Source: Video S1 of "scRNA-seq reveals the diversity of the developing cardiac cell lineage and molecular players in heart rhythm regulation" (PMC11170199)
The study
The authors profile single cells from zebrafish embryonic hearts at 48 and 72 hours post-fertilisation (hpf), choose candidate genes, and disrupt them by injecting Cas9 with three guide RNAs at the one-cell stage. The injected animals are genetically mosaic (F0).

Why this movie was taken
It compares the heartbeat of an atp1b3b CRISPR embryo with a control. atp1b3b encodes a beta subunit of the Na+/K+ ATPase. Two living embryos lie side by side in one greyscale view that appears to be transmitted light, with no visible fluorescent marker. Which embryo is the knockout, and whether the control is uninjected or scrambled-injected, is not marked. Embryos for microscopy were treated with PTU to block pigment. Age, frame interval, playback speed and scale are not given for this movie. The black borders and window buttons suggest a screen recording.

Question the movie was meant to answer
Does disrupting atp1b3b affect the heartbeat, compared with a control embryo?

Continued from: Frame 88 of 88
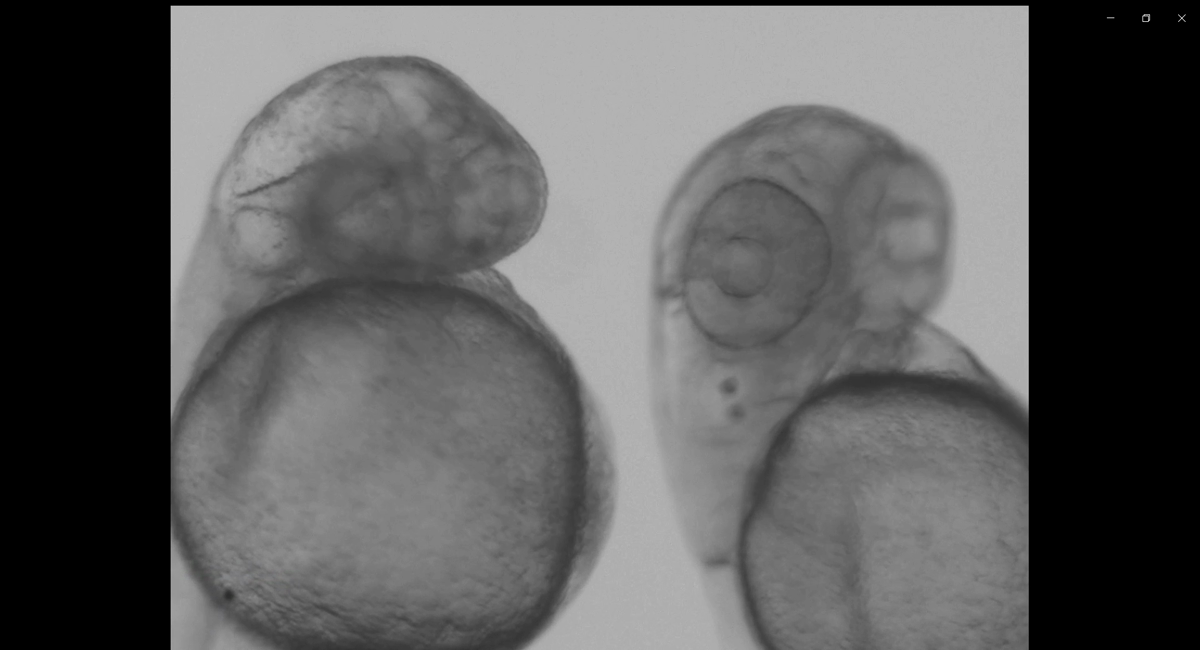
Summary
The zebrafish heart moves blood through alternating filling and contraction of connected chambers, at a rate set by pacemaker cells at its venous end. Each beat needs electrical spread between myocytes and calcium removal, and both depend on ion gradients kept by the Na+/K+ ATPase. Both embryos' hearts beat throughout, and blood cells stream across both yolks. In the embryo with the clearly outlined eye, the body-side part darkens and narrows to an arch by frame 5, pales and rounds by frames 7–9, and turns dense again at 11–12, just after the front compartment draws back. This probably reflects blood passing between compartments, with the front one perhaps the atrium because the yolk's blood stream runs toward it, but chamber identity remains uncertain.

That heart's front compartment draws back near frames 2, 11, 19, 28, 36, 45, 53, 62, 71, 79 and 88, a cycle of about 8.6 frames. The other heart, seen over the front of the yolk just under the head, contracts from about frames 9, 23, 38, 52, 67 and 81, a cycle of about 14.4 frames. It is therefore about 40% slower, yet regular, with a quiet spell of about eight frames between contractions. Neither heart visibly weakens.

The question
The movie shows a clear difference in heartbeat between the two embryos: one beats at about 0.6 times the rate of the other. They share the frame interval and bath, so the ratio holds even though beats per minute are unknown. If the slower embryo is the atp1b3b knockout, disruption lowers heart rate without abolishing rhythm, contraction or circulation. The authors' text supplied with the companion movie says heart rate was significantly lower in atp1b3b knockouts, which would make the slower embryo the knockout, but that assignment is borrowed, since the frames mark no genotype. A similar slowing is known for a related subunit: zebrafish atp1b1a mutants have a reduced heartbeat rate (PMC4973367). One mosaic animal per group cannot establish a general effect, and injection damage or delayed development could contribute.

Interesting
1. The slow heart's extra time falls mainly in its quiet, filling phase, while its contraction still takes about six frames. Slower pacemaker firing is therefore likelier than sluggish contraction (moderate confidence). Its parts near the yolk and beneath the head share one period, so no two-to-one block is visible. Voltage or calcium imaging of pacemaker and chamber myocytes could test this.

2. Developmental delay alone is an unlikely cause. In wild type, heart rate rises from 137 to 171 beats per minute between 48 and 72 hpf, and was 106 at 24 hpf (PMC13262856), so a ratio of 0.6 would need almost a 24 against 72 hpf mismatch. The slower embryo's head is more mottled and tightly bent over its yolk, which may be angle or some delay (low confidence). Staged, matched siblings would settle it.

3. In the companion movie the two embryos also differ, with cycles of about 26 and 15 frames, nearly the same ratio. Two genes could act on a common pacemaker step, or editing itself could slow hearts; the authors report no slowing with scrambled guides. Rescue with guide-resistant atp1b3b mRNA in genotyped embryos would separate these (speculative).

